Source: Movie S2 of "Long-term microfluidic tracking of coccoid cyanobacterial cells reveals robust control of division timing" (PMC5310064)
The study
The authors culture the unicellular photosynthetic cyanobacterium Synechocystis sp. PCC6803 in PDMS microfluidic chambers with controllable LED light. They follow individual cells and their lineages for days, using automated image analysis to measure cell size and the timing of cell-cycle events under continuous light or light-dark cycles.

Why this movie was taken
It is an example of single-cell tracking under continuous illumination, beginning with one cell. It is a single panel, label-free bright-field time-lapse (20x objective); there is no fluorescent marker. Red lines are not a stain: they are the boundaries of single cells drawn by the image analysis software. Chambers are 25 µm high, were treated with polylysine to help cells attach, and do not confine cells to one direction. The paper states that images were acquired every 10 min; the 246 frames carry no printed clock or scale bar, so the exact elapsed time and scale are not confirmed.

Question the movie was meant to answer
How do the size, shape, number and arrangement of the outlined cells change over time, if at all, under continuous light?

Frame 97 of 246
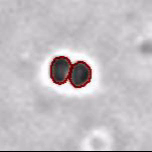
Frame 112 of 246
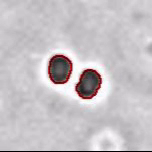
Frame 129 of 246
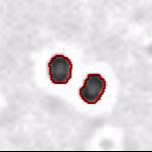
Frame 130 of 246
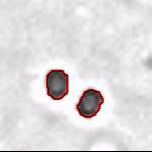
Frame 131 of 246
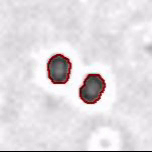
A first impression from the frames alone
The cells were split at different constriction stages, so the three cycle times may not share one endpoint. Seen: after the founder's split (frame 85) the daughters are two separately rounded outlines meeting at a narrow contact, and the last undivided outline (frame 78) has a waist of roughly 60-65% of lobe width by eye. In the second round (frames 213 and 244) the cut is a straight line across a wider neck, roughly three-quarters of lobe width. The first of these pairs reaches about two-thirds only near frame 244. Inference: by the founder's geometry, the second-round divisions come later than their split frames suggest. The 22 h and 27 h intervals would then be underestimates, and the 5 h sibling lag is uncertain. The unequal endpoint would also help explain why the frame 213 pair is still in contact 33 frames after its split, while the founder's daughters parted about 19 frames after theirs. This changes how the asynchrony and slow cycles should be read.

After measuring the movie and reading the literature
Software may split cells at unequal pinching stages
In this one family of cells the tracking software probably declared the first cell divided at a slightly deeper waist than its two daughters, which may shorten a daughter's cycle time by a few hours, while the roughly 5-hour delay between the two sisters survives re-timing.

The tests that would settle this cannot be run: there is no membrane dye to date septum closure, and none of the 3 other movies carries software outlines. In addition, 1 of 4 re-timing analyses gives no significant founder-daughter difference. What follows is one lineage with three divisions.

When a round cyanobacterium divides, its waist narrows over many hours. The first reader proposed that the software called the three divisions at different waists, so the cycle times are not comparable. The founder is cut at frame 80 and its daughters at 213 and 243. The fitted waist-to-lobe ratio at the cut, adjusted for focus, is 0.729 for the founder, 0.796 for the lower-right daughter and 0.814 for the upper-left daughter. The founder is thus more constricted than 2 of 2 daughters, but by less than one native pixel, and never at the 0.60-0.65 the reader estimated. The lower-right gap excludes zero in 3 of 4 analyses; it fails when only dark-focus frames are used and the largest simulated orientation bias is removed.

A classifier endpoint is the likely cause, though it was not rerun. The Methods decide one cell or two from area, eccentricity, circularity and centre spacing, smoothed in time, then partition by k-means; the distributions overlap. Founder and lower-right cell show the same waist at the same area in 2 of 2 area bins, so the daughter seems simply to have been cut when smaller.

For timing, the lower-right cell needed another 11-21 frames to reach the founder's stage, with intervals from about zero to 42. Its 22.2 h is probably short by 2-3.5 h, possibly by nothing. Early thresholds (0.92, 0.90) give 125 and 131 frames against 133 drawn, so the lengthening concerns late constriction only.

The sister lag is not undermined. Both sisters were cut at indistinguishable ratios and the lag at a matched waist is 27-36 frames, never below 21, in 4 of 4 analyses. The sisters had equal area at frames 203-212, so in this pair the lag lies in constriction. Comparable sister differences are already plotted in Fig. S10a.

The long contact of the lower-right pair is only partly explained: 3 Movie S1 doublets part at different waist ratios.

The nearest opened paper is the source itself. It gives the method and about 1 h uncertainty but does not show this mismatch in the figures viewed. What remains is a small measurement caveat, seen in one lineage, cause inferred.

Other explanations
1. Focus, orientation and coarse pixels make the founder-daughter gap. For: 1 of 4 analyses reaches zero; founder dark sample before the cut is only n=4; background was darker then (about 197 v 218). Against: 3 of 4 analyses exclude zero; simulated orientation bias between founder-like and LR-like angles is mostly within 0.02. 30%. For the apparent UL-LR gap this is the favoured explanation (85%).

2. Septa truly closed at different outer waists, and the software was right. For: nothing in bright field excludes it. Against: the pipeline has no septum signal. 15%.

3. The LR pair's long contact is due to its early cut. For: LR reaches 0.74-0.70 only at frames 232-246, a stage the founder passed at 84-89, 9-14 frames before parting near 98. Against: 3 Movie S1 doublets part at different ratios. One pair; 40%.

4. UL is tilted, hiding its waist. Against: its length equals LR's at frames 203-212 (37.8 v 37.9 px) and so does its area. Not tested in depth. 15%.

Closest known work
Nearest, opened: PMC5310064 (the source). Same: this movie, the classifier, about 1 h timing uncertainty, and the range of sister differences. New here: only the measured waist at 3 called divisions and the re-timing of one lineage.
PMC6275512 (passages opened): lineages of another cyanobacterium, Synechococcus; passages read do not examine constriction stage at the called division.
PMC9426451 (abstract only): E. coli, timing of FtsN arrival and constriction onset; not endpoint error.
PMC7153852 and PMC4122790 (abstracts only): segmentation tools; the latter names indistinct division sites as a failure mode.
No paper found that tests this exact point.

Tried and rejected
Inpainting under the red outline: rejected after the split, since the ratio jumps at frame 213 when the septal line is drawn; before it the order is the same (0.690, 0.777, 0.855). Outline passes with drop-outs or thickened necks were replaced by a check, with 3 remaining drop-outs removed in a check. A check crashed. UL's higher raw ratio was rejected as a real split difference. My earlier '1.5-5 h' shortfall was too firm: one analysis reaches zero. My earlier statement of 148-161 frames left out the thresholds 0.92-0.86. UL crossings at 0.80 and below have upper limits beyond the end of the movie. Movies S3 and S4 were only viewed.

